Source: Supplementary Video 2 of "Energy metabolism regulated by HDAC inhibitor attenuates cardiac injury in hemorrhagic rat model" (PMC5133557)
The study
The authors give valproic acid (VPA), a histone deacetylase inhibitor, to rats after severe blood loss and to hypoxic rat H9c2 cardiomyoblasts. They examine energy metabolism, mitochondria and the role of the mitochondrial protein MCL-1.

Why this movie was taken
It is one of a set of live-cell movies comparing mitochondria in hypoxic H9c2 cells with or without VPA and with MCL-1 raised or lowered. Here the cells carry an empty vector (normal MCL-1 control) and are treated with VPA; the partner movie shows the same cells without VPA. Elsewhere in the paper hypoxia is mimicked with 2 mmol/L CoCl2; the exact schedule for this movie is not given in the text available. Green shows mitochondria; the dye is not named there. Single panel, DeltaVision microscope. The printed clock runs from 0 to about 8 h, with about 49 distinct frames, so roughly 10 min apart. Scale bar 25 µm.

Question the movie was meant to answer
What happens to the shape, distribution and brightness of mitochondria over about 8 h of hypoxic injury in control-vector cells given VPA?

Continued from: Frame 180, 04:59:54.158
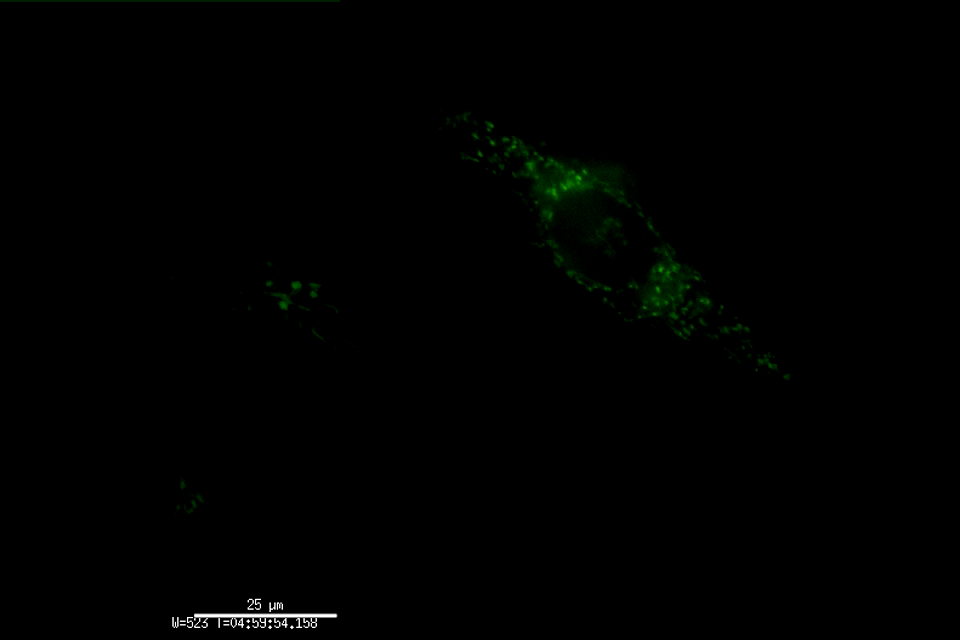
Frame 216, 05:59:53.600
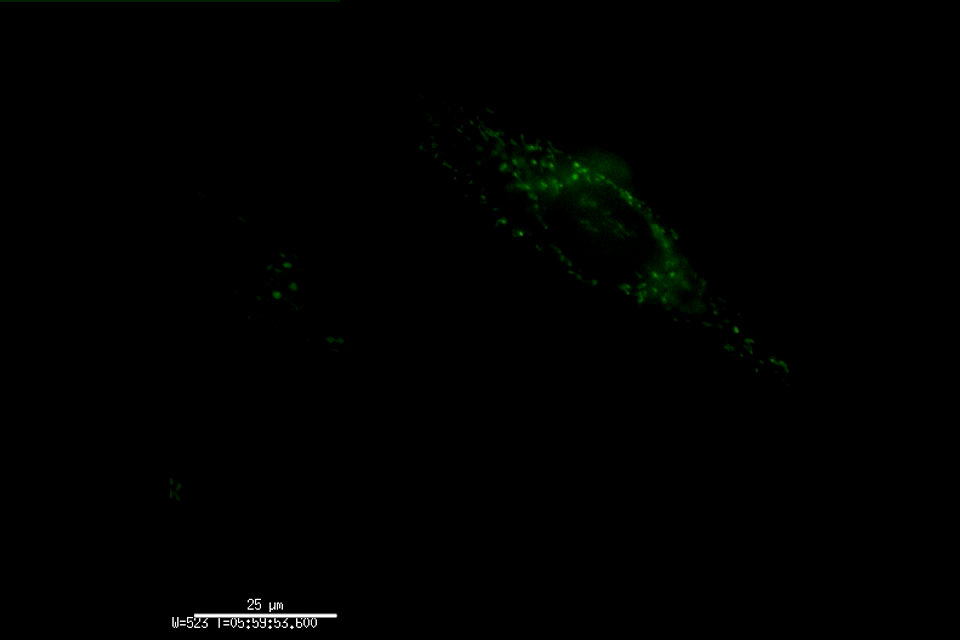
The brightly labelled cell broadens its upper end and shifts mitochondria into it, while its lower process becomes sparsely populated. Mitochondria begin to fan out from the upper nuclear pole by about half an hour; by the hour they fill a wide wedge, with a separate file along its outer edge. Actin-driven spreading probably widens this end, with microtubule transport filling it. The lower process thins from about forty minutes, as mitochondria line the opposite nuclear flank more densely. The haze beside the upper pole rounds into a dome, perhaps a raised part of the cell or a bleb, which alone would not show injury.

Beads and short rods still dominate, without a clear further step in fragmentation, and label persists.

The upper neighbour briefly aligns its mitochondria, then keeps a few dimmer round bodies with scattered pieces in its processes. The lower one retains only faint fragments right at the field edge. Because its nuclear region left the field in the first hour, these are probably the last of its trailing part, and movement out of view is the simplest explanation, though dimming may add to it.

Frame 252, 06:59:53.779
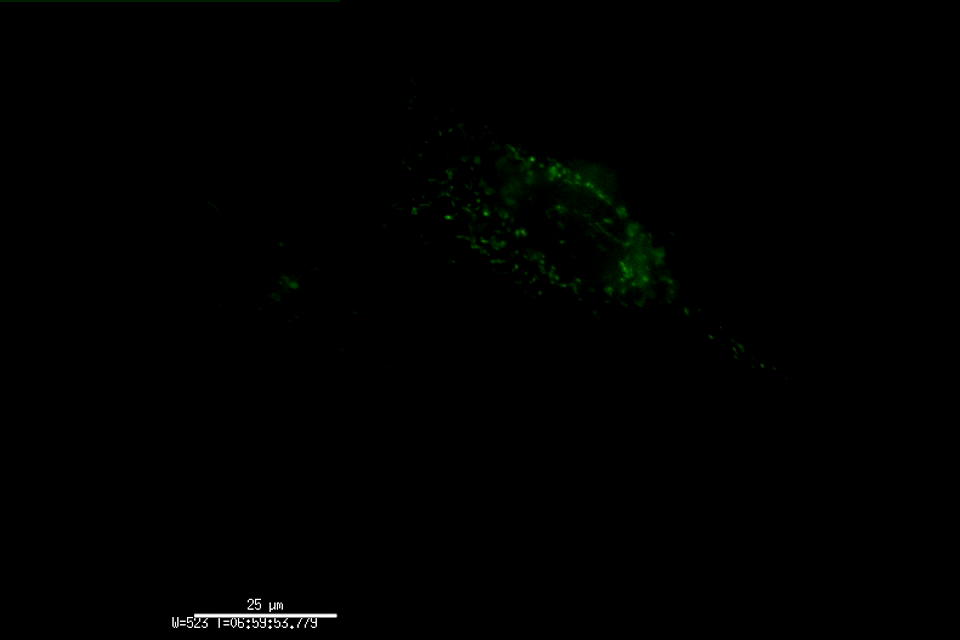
The brightly labelled cell broadens along the flank facing its neighbours and populates it with mitochondria. The thin file beside the nucleus thickens from about twenty minutes, and by half an hour it is a band of separate rods and beads several mitochondria deep, continuous with the widened upper end. Actin-driven spreading probably opens this thin region, with microtubule transport filling it. The dense patch at the upper nuclear pole persists for about forty minutes, then thins to a chain along the nuclear edge, so it may supply some of these mitochondria. The lower process keeps only a sparse file.

Short units still dominate, although a thin thread near the nucleus shows that some elongated mitochondria remain. Total label falls a little, but individual mitochondria keep their brightness, so thinning of the hazy central region probably accounts for most of it and nothing suggests collapse. The persistent dome does not progress to visible blebbing.

The upper neighbour's round bodies fade to a small dim cluster although mitochondria in the bright cell do not dim, so this loss is specific to that cell; depolarisation, dye loss, mitophagy or a change of focal height could cause it. The lower neighbour's last fragments disappear at the field edge within twenty minutes, which fits departure and gives no evidence of death.

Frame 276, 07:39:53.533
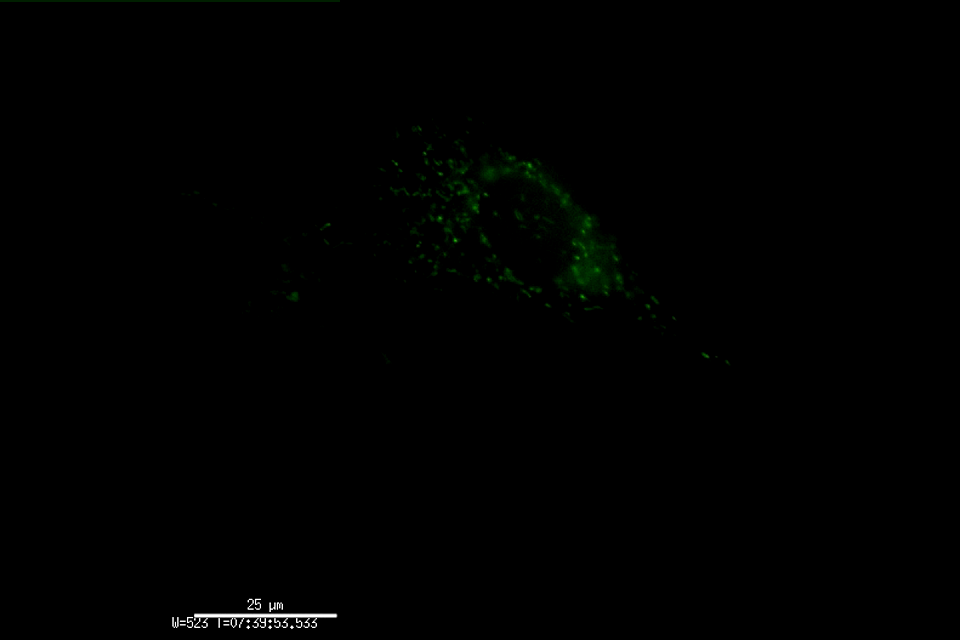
The brightly labelled cell is probably migrating toward its broad upper end. Its nucleus moves roughly 8 µm that way at a fairly steady pace, and after the first ten minutes the farthest mitochondria in the lower process withdraw about 9 µm. The neighbour's cluster does not make the same shift, so stage drift cannot explain this. Actomyosin contraction probably pulls in the tail and helps push the nucleus forward. The mitochondria ahead of the nucleus stay near the leading edge, so they crowd into a denser wedge, while those along the flank thin to a narrow file. Earlier broadening was therefore probably front formation rather than injury.

The dome beside the upper pole is gone within ten minutes, further against damaging blebbing. Beads and short rods persist, some briefly curved, with no further fragmentation. Label is modestly weaker but clearly mitochondrial, so this cell shows no collapse.

The upper neighbour still holds scattered dim rods and a small cluster, so it has not fully lost its label.

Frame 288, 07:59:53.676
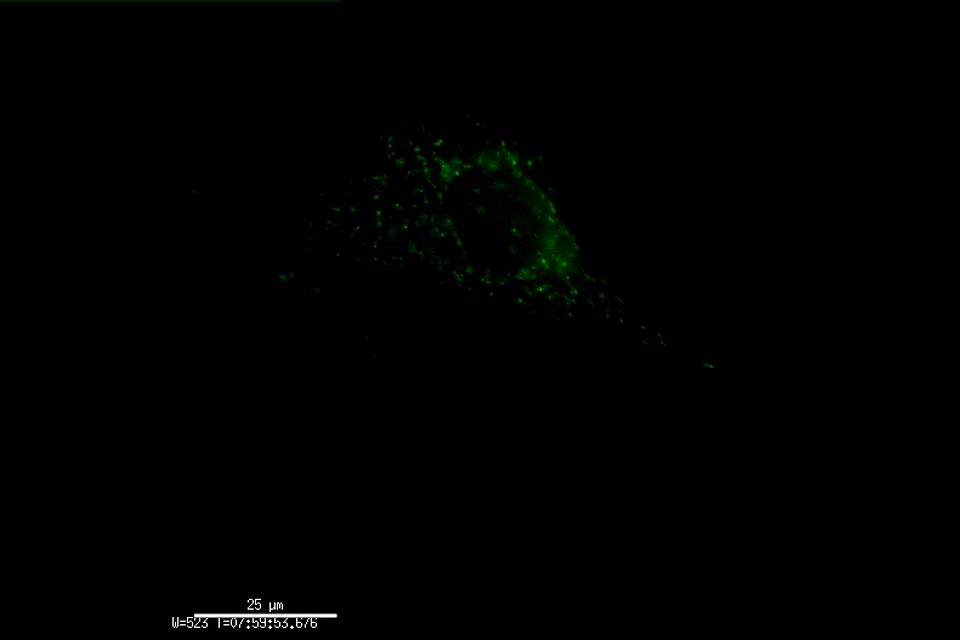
The brightly labelled cell keeps migrating toward its broad end, which supports the front–rear reading. Its nucleus advances another 6–7 µm, while mitochondria ahead of it reach roughly 10 µm farther, mostly in the last ten minutes. The crowded wedge thereby opens into a looser fan, probably through lamellar spreading and kinesin-driven transport, although some of the foremost pieces may belong to the upper neighbour. The rear process withdraws only a few micrometres and keeps a sparse file of mitochondria, so tail retraction lags behind.

A thread of about 6 µm appears beside the nucleus at ten minutes, then is barely visible, from division or a focus change; beads and short rods still dominate. The upper neighbour retains only a faint cluster.

Over eight hours this cell's network became shorter, dimmer and more dispersed but stayed dynamic, without visible collapse. Individual mitochondria lost roughly half their brightness, nearly all of it in the first three hours. Of its neighbours, the upper one truly faded, while the lower one mainly moved out of the field, so only two cells report on the outcome. Nothing here attributes survival to VPA.

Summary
H9c2 myoblasts continually divide, fuse and transport their mitochondria, so network form reflects DRP1-driven fission against mitofusin/OPA1-driven fusion, with motors on microtubules setting position. None of these proteins is labelled here. At 0 h one spindle-shaped cell held a dense, bright network of threads, rods and loops, while two neighbours held sparse, dimmer mitochondria. Over the first two hours the bright cell partly fragmented, partly re-elongated (about 30–40 min) and repeatedly gathered and respread its mitochondria; its nucleus slid about 7 µm toward the upper process in the first 90 min. Shortening was slow overall: units longer than 2.5 µm fell from about 24% in the first 2.5 h to 19% by 2.5–6 h and 13% in the last two. By 3 h the network had spread into both processes, its span growing from about 58 µm at its shortest to about 77 µm; later it reached the field edge. From about 5.5 h the upper end broadened; from about 7 h the nucleus advanced toward it and the opposite process withdrew, consistent with migration. Individual mitochondria dimmed by about 40% in two hours, then held nearly steady. The lower neighbour moved out of the field, its nuclear region within about an hour and its last fragments by 6.3 h. The upper neighbour alternated between rods and round bodies, then faded almost completely by 8 h.

The file continues to 13 h. The bright cell remains labelled, rounds up at about 11.2 h, becomes two-lobed at about 11.7 h and respreads with two mitochondrial groups drawing apart. This is probably mitosis, although only one group later surrounds a clear nucleus, so rounding followed by uneven respreading is not excluded.

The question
The movie answers partly. In the one cell followed throughout, mitochondria went from mixed threads, rods and loops (0 h) to mostly beads and short rods (5 and 8 h), spread from a perinuclear mass into both processes and then a broad front, and dimmed without visible collapse. The 0, 2, 5 and 8 h frames show this; the 40 min frame shows that early fragmentation was partly reversible. Dimming cannot be assigned to depolarisation, because the dye is unnamed and bleaching, dye loss, thinning and focus contribute. Mitochondria in the cell of the untreated partner movie also dimmed to roughly half in the first two hours and then levelled off, and that cell also stayed labelled and intact to 13 h. The early dimming is therefore not specific to VPA, and survival of one cell in each movie cannot show that VPA protects.

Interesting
First, the bright cell appears to polarise and migrate under stress, with mitochondria filling the front ahead of its nucleus. Migrating lung fibroblasts also place mitochondria at the leading edge, alongside increased fission and ATP production (PMC9870082), so short units here need not mean injury. They may supply ATP there, or simply follow microtubules into a spreading lamella. I am fairly confident of the movement, less of its cause. Imaging actin and microtubules alongside a local ATP sensor, with kinesin-1 inhibited, would test it.

Second, the neighbours form round bodies up to about 2 µm across, which may be swollen mitochondria, curled rods or clumps; round units gave way to rods at least once. Confidence is moderate for their presence and low for their identity. Matrix and outer-membrane markers with z-stacks or correlative electron microscopy would distinguish these, and cyclosporin A would test permeability-transition swelling.

Third, the upper neighbour's mitochondria fade between about 3 and 8 h while those of the bright cell hold steady under the same illumination, so bleaching alone does not explain it. Depolarisation, mitophagy, dye loss or a change of focal height remain possible, and confidence is low with one such cell. Many cells could be tracked with TMRM, a potential-independent mitochondrial marker and a death reporter, with and without VPA.

